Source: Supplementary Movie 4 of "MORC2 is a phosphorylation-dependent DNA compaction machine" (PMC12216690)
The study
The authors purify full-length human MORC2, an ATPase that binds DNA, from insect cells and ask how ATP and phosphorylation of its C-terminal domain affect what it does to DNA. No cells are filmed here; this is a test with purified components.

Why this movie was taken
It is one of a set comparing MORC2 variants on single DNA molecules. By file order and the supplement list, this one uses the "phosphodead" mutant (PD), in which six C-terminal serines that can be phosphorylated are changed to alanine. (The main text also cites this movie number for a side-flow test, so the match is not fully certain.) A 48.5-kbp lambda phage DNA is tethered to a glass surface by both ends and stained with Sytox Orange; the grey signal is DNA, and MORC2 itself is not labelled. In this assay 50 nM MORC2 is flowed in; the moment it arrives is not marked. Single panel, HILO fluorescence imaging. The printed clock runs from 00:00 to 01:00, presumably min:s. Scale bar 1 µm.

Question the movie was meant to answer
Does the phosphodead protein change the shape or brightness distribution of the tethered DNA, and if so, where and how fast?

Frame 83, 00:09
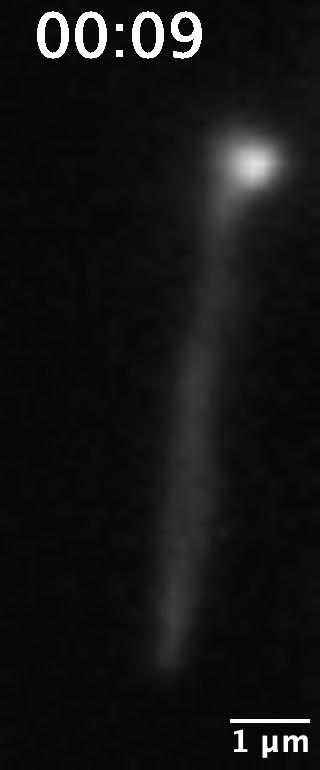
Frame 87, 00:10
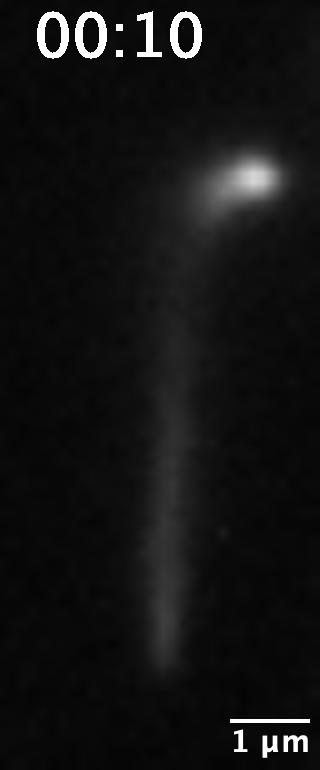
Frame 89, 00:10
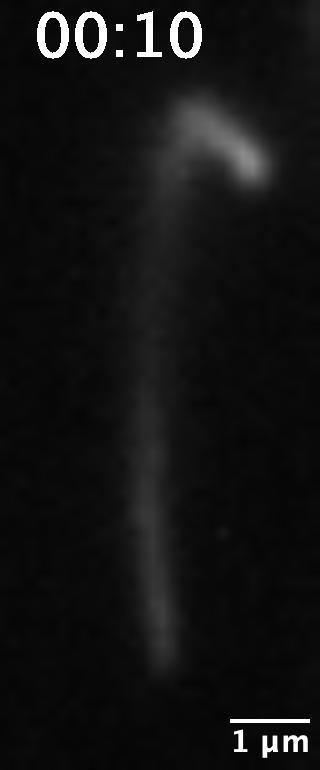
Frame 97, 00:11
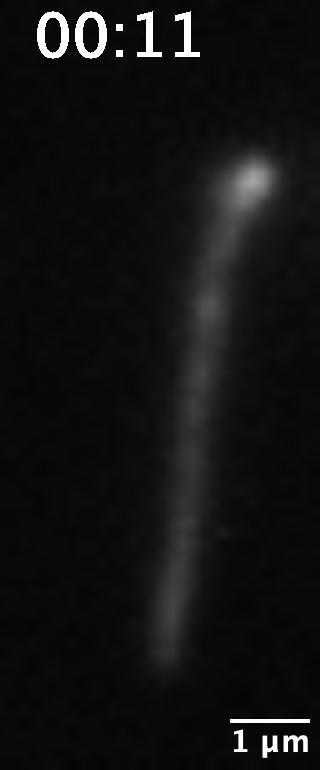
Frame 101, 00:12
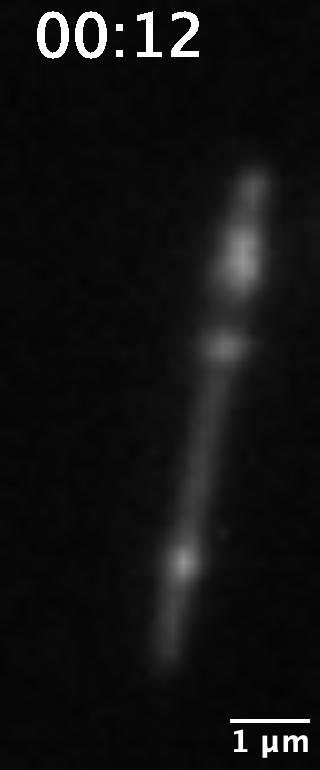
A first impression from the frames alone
Freely folding slack is gathered at several separate sites within one to two seconds. Seen: for about 11 s the slack only folds and reopens beside the upper anchor. From about 00:11 to 00:13 it becomes a straight chain of compact foci, including one near the lower end, far from where the slack had gathered. Inference: near-simultaneous onset at distant sites suggests either that protein arrives as one front or that bridging needs a threshold number of bound MORC2 molecules. Growth from a single nucleus is less likely. MORC2 is unlabelled and its arrival is unmarked, so the two cannot be separated. A simultaneous easing of flow could have released the slack and helped it bridge.

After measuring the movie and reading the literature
Slack DNA collapses into beads in one second
In one filmed DNA molecule, about nine seconds after flow begins, loose DNA exposed to a fast mutant of MORC2 gathers into a row of lasting bright beads within about one second, including one bead far from where the slack had collected; why the beads start so close together was not tested.

What could not be tested comes first: no movie has buffer alone, labelled MORC2, a marker of arrival or a second concentration. Cause is therefore inferred, and no tool calls remain.

The observation is real, in one molecule. From about 2.5-2.8 s flow sweeps the slack over the upper anchor, where about 20 of 48.5 kb flaps for roughly nine seconds. At frames 96-101 (11.2-11.8 s) it leaves. The middle and low foci, about 2.4 um apart, both reach half size at frame 101, and another follows at 105. The low site is flat until frame 99, then gains about 2.4 kb in two frames while its flanks lose little, so DNA slid in. The foci then last 48 s. Two results blunt this: a faint spot at frames 96-97 may be the middle focus starting 0.4-0.5 s before the low one, and the tether quietens only from frame 108, about a second after the first foci.

Neither of the first reader's explanations is established. The order of foci shows no bottom-to-top sweep, but a front crossing within a frame would leave none. Wild type waited about 28 s in its movie, so arrival is unlikely to set the whole lag. Independent nucleation as slow as the lag is unlikely (9e-5 for five foci, about 0.009 for the three clean ones); a shared dead time plus one-second nucleation fits easily (0.14-0.37). A threshold is suggested, not shown, and the foci share one tether.

Other movies limit the claim. Distant, near-synchronous foci occur in 1 of 3 active-protein movies. Wild type gathers over about two to six seconds, beside the slack. The side-flow cluster looks diffuse again at 01:54. Lasting foci are absent in 0 of 3 exceptions among defective mutants, that is, none of S87A, N39A or 1-603 shows them. In S87A and 1-603 suddenly released slack became broad and mobile, so easing of flow alone is unlikely, though these are two molecules and not buffer.

Turnover of 0.11 ATP per minute makes repeated strokes an unlikely driver. Wild-type clusters form equally fast without added ATP but wash off; the authors suspect residual ATP.

The paper already gives punctae along the DNA, a PD lag of about 10 s, compaction of about 1 s and a kymograph of the sequence. The nearest paper, on BsSMC, reports a lag then simultaneous compaction along the DNA, read as cooperativity and backed by a concentration series. What remains is the timing among foci on one molecule: a new case of a known kind.

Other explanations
1. Common arrival time plus fast ordinary nucleation (about 0.25 as the whole explanation). For: a shared dead time gives the synchrony with probability 0.14-0.37 and needs no threshold. Against: a resolvable sweep should run bottom to top (slack is pushed up), yet the middle focus was as early as or earlier than the low one, and row 433 between them came last. A front crossing 6 um within a frame would leave no order, so this does not exclude arrival as the trigger. WT waited about 28 s in its movie, and the paper's lags are about 10 s PD, 20 s WT and 70 s S87A, so arrival is unlikely to set the whole lag; dead volume per channel is unknown, and slow rise in concentration is not excluded.

2. Easing of flow released the slack (under 0.05 alone; about 0.15 as helper). For: slack leaves the anchor at frames 96-100, just as foci form. Against: sudden slack release in S87A (about 01:00) and 1-603 (about 01:03) gave broad mobile DNA without lasting foci. That is 2 molecules with mutant protein, not buffer; flow stop there is itself inferred.

3. One nucleus that spreads (under 0.05 here). Against: the low focus forms about 190 rows (about 2.4 um) from the nearest focus then visible, with plain DNA between. In WT, however, growth beside the slack from one first focus is a fair description.

4. Loop extrusion (under 0.05). Against: slow turnover; the authors' side-flow test shows clusters.

5. Imaging artefact (under 0.02). Against: foci persist 48 s and the intensity step comes later.

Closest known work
Nearest: PMC4725763 (BsSMC, opened). Several clusters on flow-stretched DNA, a lag after protein arrival, rate scaling with concentration to power 3.6 with ATP and 2.1 without, and compaction 'simultaneously along their length'; cooperativity is inferred from the lag. It has the concentration test missing here; differs in protein and single tether.

PMC12216690 (source, opened): same assay, lag, fast condensation and punctae; no analysis of synchrony among foci.

PMC7875533 (yeast cohesin, opened): doubly tethered SxO lambda DNA, ATP-independent clusters that can merge; bridging-induced phase separation. Here the main foci do not merge in 48 s.

PMC13539107 (eukaryotic SMCs, opened): same kind of assay; labelled protein colocalises with clusters; bridging-initiated cooperative growth.

PMC11879086 (MORC2, opened): MORC2 bridges two DNAs in pulldown; no real-time imaging found in passages read.

PMC6814019 (C. elegans MORC-1): attempted, not in the open collection; its title reports multimeric assemblies causing compaction, so the same behaviour may already be in print.

Left as new: only the measured timing and DNA budget among foci on one MORC2-PD molecule.

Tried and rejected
Peak counting across movies failed as a negative control: mutant movies gave 2-7 peaks from noise, specks and tether ends. Frames, kymographs and within-movie loss of fluctuation were used instead (main 0.39 -> about 0.13; WT 0.39 -> about 0.26; no comparable sustained fall in S87A, N39A or 1-603). That measure also missed a case I could see: WT side-flow compacted but its fluctuation stayed at 0.5-0.66.

The backward tracker in a check merged neighbouring foci (rows 275/324 and 562/616) in early frames; timings were redone in a check, which still holds position fixed before frame 100.

The WT single-focus trace could not time the collapse, because folded slack is already the brightest window.

Withdrawn from my first draft: that independent slow nucleation is 'excluded', that front order rules out arrival as the trigger, that WT collapses in about two seconds, that the tether is already taut when foci appear, and that foci are 'several microns' apart.

